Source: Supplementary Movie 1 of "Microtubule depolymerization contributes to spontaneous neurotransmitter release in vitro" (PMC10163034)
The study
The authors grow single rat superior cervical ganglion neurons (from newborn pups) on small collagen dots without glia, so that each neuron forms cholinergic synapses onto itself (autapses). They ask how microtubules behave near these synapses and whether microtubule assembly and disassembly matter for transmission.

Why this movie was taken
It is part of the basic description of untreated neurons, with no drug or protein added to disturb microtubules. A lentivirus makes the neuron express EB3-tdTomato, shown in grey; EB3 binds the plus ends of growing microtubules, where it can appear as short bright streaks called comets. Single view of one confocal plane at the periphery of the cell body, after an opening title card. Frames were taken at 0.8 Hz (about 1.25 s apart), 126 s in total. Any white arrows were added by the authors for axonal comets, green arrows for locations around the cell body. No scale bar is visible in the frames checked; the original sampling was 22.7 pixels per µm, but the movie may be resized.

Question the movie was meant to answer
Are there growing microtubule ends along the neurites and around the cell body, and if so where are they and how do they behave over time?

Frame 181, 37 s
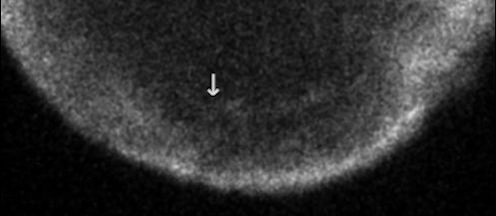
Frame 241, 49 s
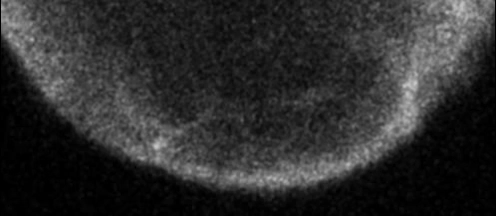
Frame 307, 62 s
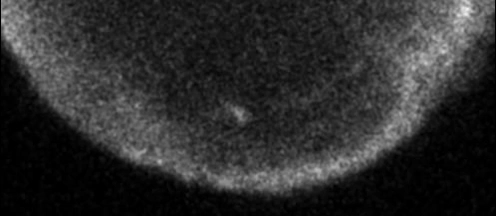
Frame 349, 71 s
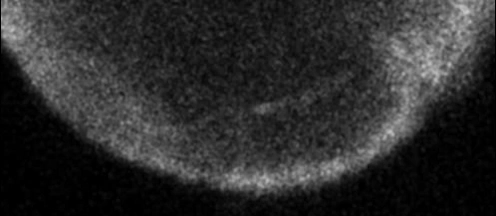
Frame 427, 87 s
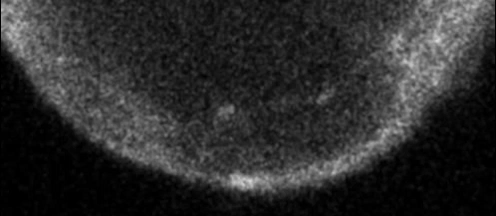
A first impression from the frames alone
One spot on the axonal route repeatedly starts, slows or diverts growing ends. Frames: several events fall within about half a micrometre of one spot (if the movie was not resized). The second comet is first seen there (34-40 s), the oblique slow comet emerges there (53-58 s), and the third comet slows and spreads there (79-90 s). The fifth comet slows and fades as it approaches (114-122 s). The first comet crosses without an obvious pause, so the spot is not an absolute barrier. Known: rescue, catastrophe and new growth can cluster where microtubules cross, at damaged lattice, at branch points or beside organelles. Inference: this may be a crossing, a branch point or a local rescue/catastrophe site. A dip of the route through the confocal plane is the main dull alternative, but it does not easily explain the oblique departure.

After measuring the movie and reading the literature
Microtubule ends use several paths near one spot
In one rat neuron, growing microtubule ends follow several different paths near one small spot, where one end stalled, but starts, stops and slow steps were not shown to be more frequent there than elsewhere.

The first reader's individual events are mostly real, but the claim that they mark one special spot is not supported by counting. Thirteen starts and ends along nine micrometres of route show no cluster beyond chance, and adding the stall of the third comet does not change that (p at least 0.30). The test would have found a strong hotspot but not a weak one. Slow steps are also not clearly commoner here: 3 of 8, all from one comet, against 12 of 46 elsewhere.

What is seen is this. The second comet appears abruptly near the spot, with nothing above background coming in along three back-traced paths. About 17 s later another end emerges within half a micrometre and grows the opposite way, slowly, over 1 µm. The third comet then arrives, slows, turns up-left along that same diagonal and stays in place for about 14 s while fading. The first comet does not cross this point: it runs about 0.5 µm lower, while the neighbouring route and the cell edge hardly move. The fifth comet fades in a stretch where the whole route is dim, so it is poor evidence.

The best reading is geometric. At least three paths can be separated: the low one, the diagonal and an upper arc about 0.9 µm above the low one before it rejoins. Several microtubules or thin bundles probably converge or cross in projection. An X shape in three late images looked persuasive, but its measured positions were too uncertain to count. Whether the tracks touch, and whether a crossing makes ends start, turn or stall, is untested: there is one plane, one cell, no tubulin or organelle label, and no second EB3 movie. A path entering and leaving focus could explain the second comet's start, and tilt could contribute to the slow, compact comet. Local bending of the neurite is not excluded.

The authors report that growth starts or ends at "defined perisomatic locations" and, to reviewers, "nucleation spots", but they do not describe this spot; Fig. 2 is fixed tissue-culture staining and adds no dynamics. The reviewer's doubt about the axon remains open: opposite growth directions would be unusual in an axon and ordinary in a soma or dendrite. Repeated starts and turning along neighbours are known from fly neurons, and slow soma comets from retinal neurons. What remains is a small example of known behaviour. Fast volumes with tubulin and organelle labels in many cells would test the causal idea.

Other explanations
These overlap, so the figures do not add to 100%.

1. Focus or tilt as a contributor, about 45%. For: route background is dim at 5.5-6.7 µm and brighter at 7-8 µm, so C2 could rise into focus and C5 leave it; the oblique comet is compact, bright and slow in projection. Against: at a true 0.22 µm/s it would climb about 3 µm in 14 s (my arithmetic), but the real section thickness is unknown. Focus alone does not explain C3's turn.

2. Chance grouping, about 60% for the claim that this spot is special. For: p of 0.30 or more in every scan, and slow steps are common elsewhere (12 of 46). Against: few events, hand-read positions.

3. Fixed rescue or nucleation site (organelle, bouton), about 12%. For: C2 and the oblique comet, 2 of 6 starts, emerge within about 0.5 µm, 17 s apart. Against: they leave in different directions; no marker.

4. The thin neurite itself moves or kinks, about 20%. For: the average image has a kink here. Against: the route at x=285 and the cell edge move little; local motion is not excluded.

5. Display artefact, under 5%: signals persist after removing holds and arrows.

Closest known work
Nearest opened: PMC7394546 (passages), fly sensory neurons. Comets emerge repeatedly from the same somatic Golgi stack, and plus ends are guided along adjacent microtubules; the paper warns that regrowth looks like nucleation. Same: repeated starts in a soma, and turning. Differs: Golgi marker, 44 stacks in 7 neurons, similar directions; here 2 starts at one spot, different directions, no marker. What is left as new: only the example in a rat sympathetic neuron, of two ends using one diagonal in opposite directions.

PMC10163034 (source; passages, Figs 1-2, supplements): same movie; defined perisomatic start/end locations and "nucleation spots", but not this spot or its several paths.

PMC12876149 (passages): EB3 comets in adult retinal ganglion and DRG neurons; soma speed 0.07 µm/s in ganglion cells, rare retrograde comets. So the oblique comet's speed is not strange.

Not opened (search excerpts only): PMC4715342, plant encounter-based catastrophe; PMC3260198, GTP-analog islands and rescue, and PMC7067398, nucleation at fly dendrite branch points. Qu et al. 2019, cited by the authors, was not found or read.

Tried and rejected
First kymograph was distorted by the arrows and redone with them masked. The tracker jumped back to the junction on the downward arm, so no speed is claimed there. C2 traced backwards: no incoming comet. The shifted control route was not empty; one of its signals is the upper arc. Random-position tests, with and without C3's pause, found no clustering, and the slow-step count showed no clear excess. The X shape in frames 529-541 was dropped as evidence because its positions are too uncertain. Searches returned no neuron-soma crossing paper; they match titles and abstracts of open papers only.

